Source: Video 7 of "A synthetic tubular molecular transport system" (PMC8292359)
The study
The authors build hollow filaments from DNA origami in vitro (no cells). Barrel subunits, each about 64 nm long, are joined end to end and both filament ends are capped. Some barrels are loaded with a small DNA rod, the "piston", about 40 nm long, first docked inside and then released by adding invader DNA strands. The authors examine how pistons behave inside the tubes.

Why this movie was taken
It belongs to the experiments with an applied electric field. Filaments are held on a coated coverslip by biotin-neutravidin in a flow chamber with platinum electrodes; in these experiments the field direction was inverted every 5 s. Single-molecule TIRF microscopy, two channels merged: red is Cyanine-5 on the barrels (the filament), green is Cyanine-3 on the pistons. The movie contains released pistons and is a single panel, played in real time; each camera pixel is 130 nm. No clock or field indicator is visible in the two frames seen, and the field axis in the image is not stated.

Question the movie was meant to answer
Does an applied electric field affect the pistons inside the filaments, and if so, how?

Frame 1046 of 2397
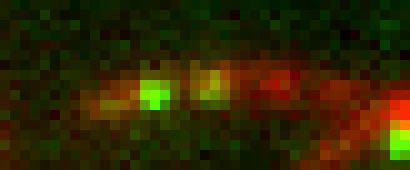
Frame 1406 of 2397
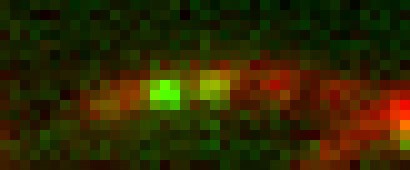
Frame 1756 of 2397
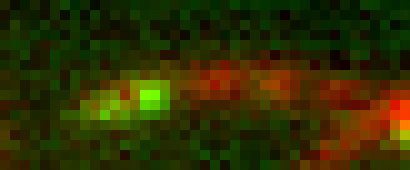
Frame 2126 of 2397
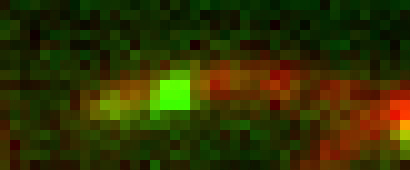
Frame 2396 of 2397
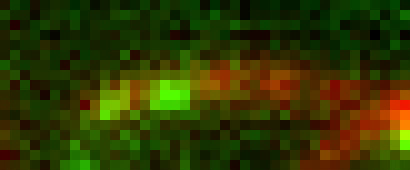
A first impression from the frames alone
After the rhythm fails, both mobile pistons favour the forward side, which suggests residual one-way bias or a changed landscape, not simply an absent field. Seen: after about frame 1700 the middle piston stops following the schedule but does not sit evenly between its stops. The kymograph shows it forward most of the time after about 1870, and the summary gives about 86%. The leader's very faint signal also stays at its far stop until about 1950. If the 86% were equilibrium occupancy of two states, it would mean about 1.8 kT in favour of forward (ln(0.86/0.14)). During shuttling, occupancy was nearly symmetric with the schedule (93% forward in forward halves, 6% in rear halves). Inference: a fixed 1.8 kT preference should have made rearward holds visibly less stable than forward ones, though kinetic trapping could hide this. A residual electrode offset, a field left weakly on in one polarity, or a change in the bore near 1700 could explain why both pistons favour the same side.

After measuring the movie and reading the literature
Rhythm stops when field stops; uneven traps remain
In this one tube a piston stops shuttling about when the electric field was programmed to end and then hops between two resting places, spending about four fifths of its time in one of them, which is probably due to uneven traps in the tube rather than a leftover field.

The first reader saw that late in the movie two pistons stop keeping time and seem to prefer the forward side. That holds for one of the two. The middle piston is forward in 82% of samples after frame 1696 (95% range 73-92%), nominally 1.5 kT. The faint leader is forward only until about frame 1950; its signal then reverses in two late stretches.

What cannot be tested comes first. There is no voltage log in the movie and no long field-free record of this tube. One test went partly against a fixed landscape: under a steady two-state model, a first quarter as low as the 59% seen occurs in 1.4% of simulations, although any quarter being so low occurs in 6.8%. And 6 of 7 pre-field samples are rear-side, over 1.7 s.

The timing is well explained. Twenty fitted half periods end at frame 1693, which is 100 s if each lasts 5 s. Fig. 4d draws 0 V from 100 s. A 380 nm trace in Supplementary Fig. 37 matches this piston by eye, so I infer the same train. Settled driven holds show two escapes in about 80 s, or one in about 70 s with a stricter cut; afterwards there are 26 in 42 s.

A leftover field is less likely. Movie 6, the only other field movie supplied, was also last driven to its positive side, yet after the train 172 of 176 samples lie on the other side. The two may be different runs, so this weakens a shared offset without excluding one.

The first reader argued that a fixed preference should have loosened the rear holds during driving. It did: rear holds wander about twice as much (median SD 0.15 against 0.08 px, ten halves each, p=0.017). In Movie 6 the piston reaches its negative stop in a median 0.36 s and its positive stop in 1.92 s, and later rests on the negative side. In two of two tubes, then, the side favoured in the drive is the side kept afterwards, with opposite polarity. This fits local traps, as the paper says: diffusion with traps after switch-off, from permanent track features. Two tubes do not prove it, and the source of the unequal wells, including neighbouring pistons, is untested.

Similar two-well landscapes are known in DNA origami rotors. The source already plots an uneven piston after switch-off. What is left as new is one piston's number and side. The finding is ordinary.

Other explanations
1. Residual electrode offset or weak field: about 5%. For: middle and leader both start forward. Against: 0 V in Fig. 4d; Movie 6 goes to the other side; leader reverses after 2030. Not excluded: Movies 6 and 7 may be different runs, and a constant offset during driving would also make one side's holds tighter in a single tube. 2. Landscape changed or still relaxing around 1700: about 7%. For: forward share rises 59 to about 90%, P=0.014 for the first quarter, though chosen after looking (any quarter 0.068); pre-field rear-side. Against: stops close to the driven ones, onset at the scheduled end. 3. Neighbour crowding (rear piston, wandering leader): may be part of the unequal wells; not separable. 4. Tracking artefact, about 3% for the middle piston: bimodal signal, two classifiers agree. Serious for the leader, whose late signal is weak, and partly for the hold-wander test, because the rear piston lies next to the rear stop; the paper's own 380 nm trace also shows disturbed lower-stop holds. 5. First reader's argument that a fixed preference should loosen rear holds: it does, so it counts for fixed wells, not against.

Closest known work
Nearest: PMC8292359 (source, opened): same field-off trap diffusion, with an uneven case plotted in Fig. 4d; left as new is only this piston's number and side. PMC11066961 (passages opened): DNA origami rotor with two intrinsic preferred orientations, about 1 kT, from structural irregularity, under a switched field; rotary. PMC4788491 (passages opened): origami rotor with second-scale docking dwells and heterogeneity; no field. PMC8429550 (passages opened): news piece on the source, nothing on bias. PMC9300469, PMC4980458: search hits, not opened.

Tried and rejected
Common forward bias: 0 of 1 other field movie. Both pistons forward: 1 of 2, the leader reverses. Misclassification: template classifier gives the same 81.8%. Drift: none. Stationarity: not cleanly passed. My first statement that drive-phase data cannot show a fixed preference: withdrawn, holds differ. My first escape count (1 in 66 s) depended on the cut; now 1-2 in about 70-80 s. Counting all Movie 6 samples as opposite: corrected to 172 of 176. Movie 6 hold escapes (1 and 0, or 6 and 2 with another phase) depend on the phase and were not used. Movies 1-5 not opened: no field, other tubes.

